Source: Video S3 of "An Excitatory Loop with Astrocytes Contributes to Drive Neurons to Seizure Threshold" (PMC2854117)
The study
The authors combine calcium imaging and patch-clamp recording, mainly in rat entorhinal cortex slices (postnatal day 14–18), to test what part astrocytes play in epileptiform discharges.

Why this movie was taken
It belongs to the description of a slice model in which NMDA is puffed locally from a pipette, in 4-aminopyridine (100 µM) and low magnesium (0.5 mM). Here one single NMDA pulse is given. Cells in layers V–VI, both neurons and astrocytes, are loaded with the calcium dye Oregon Green BAPTA-1 (brighter when calcium rises), shown in pseudocolour on a blue background. In the matching figure, one layer V neuron is also patched with a dye-containing pipette. Single confocal panel. The curved line separates field A, the region near the NMDA pipette, from the surrounding field B. An orange circle appears to mark the time of the puff and the pipette position. Frames are 356 ms apart; the printed clock runs from 0 to 33.464 s. No scale bar is visible.

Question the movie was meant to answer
After a single local NMDA pulse, does calcium change, in which cells, where, and for how long?

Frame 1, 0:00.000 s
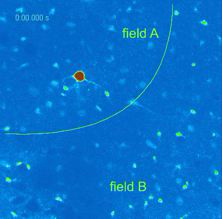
Neurons and astrocytes of deep entorhinal cortex share this slice, in a network primed to fire together but apparently between discharges. 4-Aminopyridine blocks potassium channels, prolonging spikes and boosting transmitter release, while low magnesium relieves the block of NMDA receptors. A local NMDA pulse should therefore depolarize nearby neurons and let calcium in through their receptors and voltage-gated channels. Those neurons may excite others through glutamatergic synapses, while inhibitory interneurons can restrain the spread. In other preparations, astrocytes answer released transmitter more slowly, largely by releasing calcium from internal stores. The pulse thus tests whether activity stays in field A or recruits field B, and whether glia follow.

Most cell bodies are dim and the neuropil is uniformly low, consistent with rest, though a single frame cannot exclude slow or recent activity. One soma in field A is near saturation and extends thin dendrites; it is almost certainly the patched layer V neuron, its brightness owing to dye from the pipette rather than necessarily high calcium. The scattered small, bright bodies are probably astrocytes, which often take up such dyes well, and the larger, faint ones probably neurons, but resting brightness alone cannot settle identity; response timing may help.

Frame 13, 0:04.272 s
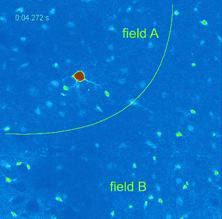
The network stays quiet: over these 4.3 s no neuron or astrocyte in either field shows a calcium rise beyond frame-to-frame flicker, and no puff marker has appeared, so this is still baseline. A synchronized discharge would load many neurons with calcium through voltage-gated channels and NMDA receptors and brighten somata and neuropil together within a frame or two, so its absence means that 4-aminopyridine and low magnesium have not set off a discharge in this interval. Inhibitory interneurons probably help hold the excitable network in check, although isolated single spikes could escape detection at this frame rate.

The small bright cells hold steady, which supports reading their brightness as dye uptake rather than ongoing calcium transients. The patched neuron also stays unchanged, but its soma is near saturation and could hide a rise; its thin dendrites or the unpatched neighbours should report a response to NMDA better.

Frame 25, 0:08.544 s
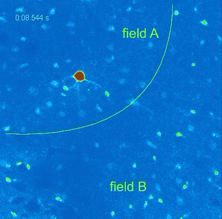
[clock 0:08.544 s] The network is still at rest: through 8.5 s no neuron, astrocyte or patch of neuropil in either field shows a sustained calcium rise, and the puff marker has not appeared. The small brightness differences among field B cells are no larger than the flicker between neighbouring frames, so they do not count as signalling.

The longer baseline says a little more about the glia. In other slice preparations, spontaneous astrocyte calcium rises typically last several seconds or more, so one starting early in this interval should have stood out as a steady brightening of a soma; none did, although events confined to fine processes could be missed. Neurons are probably still firing occasional isolated spikes, too little to recruit their neighbours. Any coordinated rise soon after the puff could therefore be linked to NMDA with more confidence, though a spontaneous discharge coinciding with it cannot be ruled out from one trial.

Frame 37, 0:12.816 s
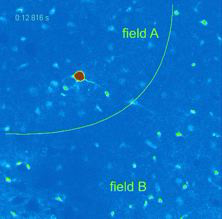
The network remains at rest through 12.8 s, with one clear exception: a small, faint cell body in field A, beside the patched neuron, begins a calcium rise of its own before any puff marker appears. It starts to brighten at about 10.7 s, climbs for a little over a second and then stays raised, more than ten times its earlier flicker, while the larger pale soma touching it does not change. Tissue or focus movement should have affected both, so the rise is probably real. It could be a neuron that began firing repeatedly under 4-aminopyridine and low magnesium, or an astrocyte starting a slow release from internal stores; its time course alone cannot separate them.

This lone event recruits no neighbour. Other somata and the neuropil in both fields hold their baseline, and the bright small cells of field B are steady, again favouring dye uptake over activity. Raised excitability is therefore still not enough, over this window, to ignite the network; inhibition is probably containing whatever sparse firing occurs.

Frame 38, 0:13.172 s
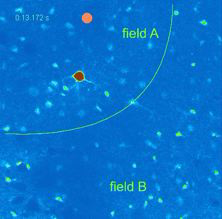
The NMDA pulse has just arrived, and many neurons in field A respond at once. In the first frame with the puff marker, pale somata on all sides of the patched cell and out to the boundary brighten together, most by several times their baseline flicker; the rounder soma below the patched neuron is among the strongest. A rise within one 356 ms frame fits direct receptor activation: NMDA opens receptors little blocked by magnesium, and the depolarization probably triggers spikes that add calcium through voltage-gated channels.

The neuropil of field A brightens in the same frame, and field B neuropil shows a much fainter rise. Since neuropil is a mat of dendrites, axons and glial processes, this suggests that synaptic output from the puffed neurons is already reaching beyond them, although field B somata do not join in strongly. The small bright cells, probable astrocytes, do not clearly change, which supports reading the responders as neurons. The patched neuron's near-saturated soma cannot report a rise, and its dendrites have not yet clearly brightened.

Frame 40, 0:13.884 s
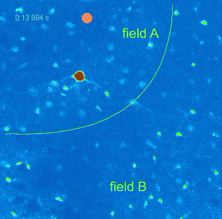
The NMDA response grows in field A, and two components begin to separate. Across the responding neurons the rise is about 1.4 times what it was when the marker appeared 0.7 s ago; the soma just inside the boundary below the field A label climbs about threefold, and those near the pipette climb steadily. This fits continuing calcium entry through NMDA receptors and spike-opened channels while NMDA lingers, with the dye summing successive spikes.

Other neurons do the opposite. The rounder soma below and to one side of the patched neuron, bright in the first puff frame, falls back almost to baseline, so its first rise was brief, probably a short burst of spikes that then paused. The tissue has not moved measurably, so these opposite changes are best read as different firing patterns.

Field B somata stay near baseline and the faint neuropil rise there has halved, so no discharge has been recruited. The small bright cells, probably astrocytes, show no clear rise, but a slower glial response could still follow.

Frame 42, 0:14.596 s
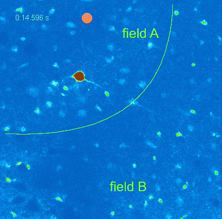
The NMDA response keeps growing in field A, and at the end of this step activity also flickers into field B. At 14.6 s, 1.4 s after the marker appeared, the neuronal calcium rise is about twice its first-frame size, and the rounder soma below the patched neuron, which had fallen quiet, rises again. The patched neuron's dendrites have become brighter than their baseline, so this cell is probably taking up calcium too, even though its soma is near saturation. Lingering NMDA that keeps neurons depolarized and firing, with entry outpacing pumps and exchangers, would look like this.

The new event is in the neuropil of field B, far from the pipette, which brightens suddenly in the part of the field farthest from it, together with one cell body at its edge. NMDA diffusing there so abruptly is unlikely; a synchronous synaptic volley is more probable. Because a confocal frame is built up line by line, it may have begun late in this frame. The small, bright cells near the patched neuron do not clearly rise, so no astrocyte response is established.

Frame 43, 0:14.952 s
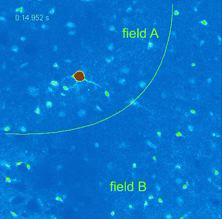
A brief, synchronous pulse of activity sweeps through the slice as the puff marker disappears, about 1.8 s after it appeared. Neuropil brightens in both fields in this frame: most strongly in field A, and more faintly but widely across field B, where one soma at the far edge reaches a clear peak and a pale one beyond the boundary rises too. Field A somata gain a little more calcium at the same moment. Such simultaneity over the whole field points to a synaptic volley, in which NMDA-driven neurons briefly excited their partners, rather than to NMDA spreading by diffusion.

It is not yet a seizure-like discharge, because most field B cell bodies do not join. Inhibition recruited by the same volley is probably cutting it short. If the marker tracks the pulse, delivery has just ended, but NMDA probably lingers because, unlike glutamate, it is poorly taken up by transporters and must mostly diffuse away. Near the patched neuron, whose dendrites remain bright, the small bright cells, probably astrocytes, show no clear rise.

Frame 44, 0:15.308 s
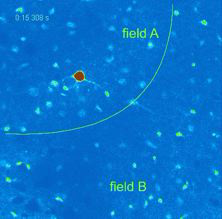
The synchronous event subsides while the local NMDA response persists. In 0.36 s the field B neuropil loses more than half of its rise and the one responsive soma at its far edge dims, whereas field A neurons keep nearly all of theirs. The contrast separates two processes. A short synaptic volley ended, probably because inhibition and the loss of spiking let calcium in thin axons and dendrites clear quickly. The somata near the pipette are still driven by lingering NMDA, with entry roughly balancing extrusion and buffering.

No seizure-like discharge has followed: the volley neither rebuilt at once nor left field B somata elevated together. The small bright cells near the patched neuron, one of which is probably an astrocyte, do not rise clearly, although a glial response lasting seconds could still come later.

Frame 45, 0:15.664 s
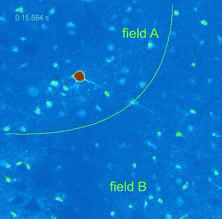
Field A neurons climb a little further, and a second, weaker synchronous event passes through the network. The neuropil of field B, which was fading, brightens again for this frame, the same soma at its far edge returns to its earlier peak, and the large pale soma beside the patched neuron brightens with it. Two such events 0.7 s apart suggest that NMDA-driven neurons are firing in short, loosely repeated bursts, each reaching distant partners through synapses but failing to hold them active.

That failure is probably the work of inhibition, which can follow each volley and stop it within a few hundred milliseconds. In field A the rise remains high after the marker has gone, which fits NMDA lingering in the tissue and calcium being cleared slowly; slow dye unbinding may add to it. The small, bright cells near the patched neuron, probably astrocytes, show no consistent rise. That says only that no fast glial response has appeared about 2.5 s after the marker; a slower one could still follow.

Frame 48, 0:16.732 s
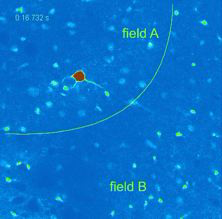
The NMDA response passes its peak: field A calcium is highest at about 16.0 s, 2.9 s after the puff marker appeared, and has dropped by roughly a sixth by 16.7 s. Neurons farther from the pipette lead the fall. The rounder soma below the patched neuron loses about half of its rise, while somata close to the pipette hold theirs. NMDA diffusing away and thinning first at the edge of the puffed area would produce this order, as pumps and exchangers begin to outpace entry.

The patched neuron is out of step. Its dendrites are among their brightest now, while its neighbours dim, and the saturated area of its soma slightly widens. It is therefore probably still taking up calcium, perhaps during renewed firing, since the tissue has not shifted measurably.

The synchronous neuropil events have stopped, and field B is back close to baseline. No seizure-like discharge followed them, and the small, bright cells, probably astrocytes, show no coordinated rise.

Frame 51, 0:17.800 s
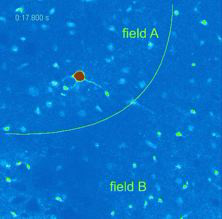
Field A continues to recover 4.6 s after the puff marker appeared, with the mean calcium rise about a third below its peak and no discharge. The recovery is uneven: the rounder soma below the patched neuron keeps falling and the large pale soma beside it is dimming too, while the cells next to the pipette have hardly changed. This supports NMDA diffusing away from a source, with calcium clearance winning first where the drug was thinner, although intrinsic differences between cells could contribute. The patched neuron's dendrites remain above baseline but are beginning to fade, so its own calcium is probably declining with its neighbours'.

Field B neurons and neuropil are at or near baseline and the earlier synchronous events have not recurred. As the direct drive weakens, late ignition becomes less likely, though not excluded. The small, bright cells, probably astrocytes, still show no sustained rise; the neuronal firing, though widespread in field A, may have been too brief to release the transmitter they need.

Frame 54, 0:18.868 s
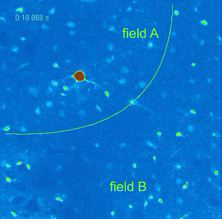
Field A neurons are about halfway back to rest 5.7 s after the puff marker appeared, and no discharge has started. The mean calcium rise is now about half its peak, but cells beside the pipette keep most of theirs, whereas the somata below the patched neuron have lost nearly all. Calcium pumps and exchangers are therefore winning from the edge of the puffed area inward, as expected if NMDA remains longest where it was most concentrated. The patched neuron's dendrites are dimmer than two seconds ago, yet still slightly above baseline.

In field B, the small bright cells and most paler somata are at baseline and the neuropil is quiet, so the brief synchronous activity left no lasting recruitment. Astrocytes have now had several seconds in which a response to transmitter released during the neuronal firing could have appeared in their somata. The lack of a clear one makes such a response less likely, although calcium signals confined to fine processes could go unseen.

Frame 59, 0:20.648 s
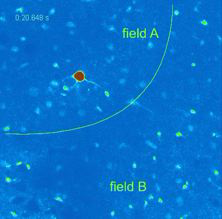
Most field A neurons are approaching rest 7.5 s after the puff marker appeared. The mean calcium rise is about a quarter of its peak: the somata below the patched neuron are at or near baseline, and the patched cell's dendrites have returned to it, while cells nearest the pipette still hold close to half of theirs. Slow clearance would look like this, with calcium pumps and exchangers outpacing the remaining entry, and NMDA persisting longest close to its source.

Field B neurons and neuropil show no coordinated rise, and the small bright cells, probably astrocytes, keep their levels in both fields. A glial response evoked by the pulse is now less likely, at least in somata. The local firing and its short synchronous events probably neither overcame inhibition for long enough nor released enough transmitter to drive store release in astrocytes.

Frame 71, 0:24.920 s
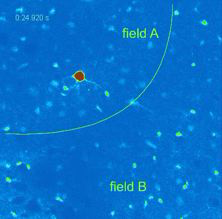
The network stays quiet 11.7 s after the puff marker appeared, and field A neurons are nearly back to rest, with the mean calcium rise below a tenth of its peak. A few cells keep a small tail, including the soma just inside the boundary below the field A label and one compact body beside the patched neuron. Calcium in these may clear more slowly, or the compact one may be a glial cell with a slower response; its unsteady baseline makes this uncertain.

In field B, neurons and neuropil show no wave of recruitment. One small bright cell there has been brighter, on and off, for about a second. It acts alone and late, so it may be a spontaneous astrocyte event rather than a response to the pulse. With no coordinated glial rise this long after NMDA, the single pulse seems to have engaged mainly neurons near the pipette, with only brief synaptic excitation of distant ones.

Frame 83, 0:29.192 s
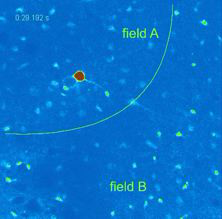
The network has settled into a quiet steady state 16 s after the puff marker appeared: no discharge has started, and field A neurons are back at their pre-puff level within flicker. The pale somata beside and below the patched neuron are unchanged over these 4.3 s, so calcium clearance has run its course there, with pumps and exchangers again matching resting entry. Only small residual tails could remain in a few cells.

In field B, the small cell that had brightened falls back toward its earlier level within about 0.7 s. The whole episode lasted under 2 s, short for a typical astrocyte store-release event, and it involved no neighbour, so it may have been a brief spontaneous signal or noise in a bright cell. The other probable astrocytes keep their levels, and the neuropil does not brighten. Even with 4-aminopyridine and low magnesium raising excitability, the pulse has left neither delayed recruitment nor a coordinated late response in astrocyte somata.

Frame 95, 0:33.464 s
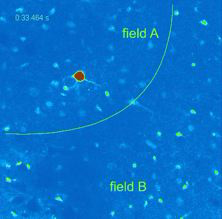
The network ends the recording at rest: 20.3 s after the puff marker appeared, no discharge has started, and neurons, neuropil and probable astrocytes hold their levels in both fields. Field A somata neither dim further nor rebound, and the patched neuron's dendrites stay near their pre-puff brightness, consistent with calcium entry and extrusion being back in balance.

This single pulse therefore gave a clear, transient calcium rise in about twenty field A somata, peaking about 3 s after the marker appeared, half gone by 6 s and over within roughly 10-12 s in most. It also sent brief synchronous activity into the field B neuropil, which died out within a second or two. The drive was probably too short to overcome inhibition and keep field B recruited, and released too little transmitter to trigger astrocyte store release. Because the small bright cells never responded convincingly, timing could not confirm here that they are astrocytes, and signals in fine processes could have been missed.

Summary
Deep entorhinal neurons respond to NMDA by depolarizing and taking up calcium through NMDA receptors and voltage-gated channels. 4-Aminopyridine and low magnesium make it easier for such activity to spread. For about 13 s the network is quiet, apart from one small soma beside the patched neuron that begins a sustained rise at about 10.7 s. At 13.172 s the puff marker appears and many pale field A somata brighten within that frame. About twenty respond, from beside the pipette to just inside the boundary; the rise peaks near 16.0 s, is half gone by about 18.9 s, and is below a tenth of its peak by 24.9 s, as expected if NMDA diffuses away and pumps and exchangers clear calcium. The patched neuron's dendrites brighten too, from about 14.2 s, and recover by about 20.6 s. Field B neuropil flashes faintly at 13.2 s, more clearly at 14.6-15.0 s and again at 15.7 s, with very few somata joining, so brief synchronous output leaves field A without igniting a sustained discharge. Inhibition probably cuts it short. Probable astrocytes show no convincing coordinated response.

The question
Yes: calcium rises clearly in many field A cells, mostly pale somata that are probably neurons, for roughly 10 s. Field B shows only subsecond neuropil events and a few weakly or briefly responding somata. In the companion movie of the same field, in which two pulses trigger a discharge, field B neuropil rises about four times higher and stays up for many seconds, so the lack of a discharge here is real. Small field A cells marked there as early-responding astrocytes rise strongly in that trial but show no comparable response here. In later work with this model, single pulses gave a 10-20 s depolarization with firing and evoked a seizure-like discharge in only 15% of trials, against 82% for double pulses [PMC4751973]. The answer is clear for timing, location and lack of lasting spread, and good but indirect for cell type. The patched soma is near saturation and fine astrocyte processes are not resolved.

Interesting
Cells near the pipette recover more slowly: the closest fall to half at about 20.5 s, several distant ones by 17-18 s, and decay time shortens with distance across the responders. Calcium may last longer where NMDA is most concentrated. Confidence is moderate; test with a co-puffed tracer dye and tetrodotoxin.

The neuropil flashes reach field B within a frame or so, too fast for drug diffusion. They are probably synaptic volleys restrained by feedforward inhibition. Confidence is moderate that they are neuronal; test with field recording and paired patch clamp across the boundary, with and without a GABA-A blocker.

One small soma beside the patched neuron rises about 2.5 s before the puff while its neighbour stays flat. It could be an unusually excitable neuron, possibly an interneuron, or a spontaneously active glial cell. Confidence is high that the rise is real, low on identity; record from it during repeated pulses, with sulforhodamine 101 to mark astrocytes.

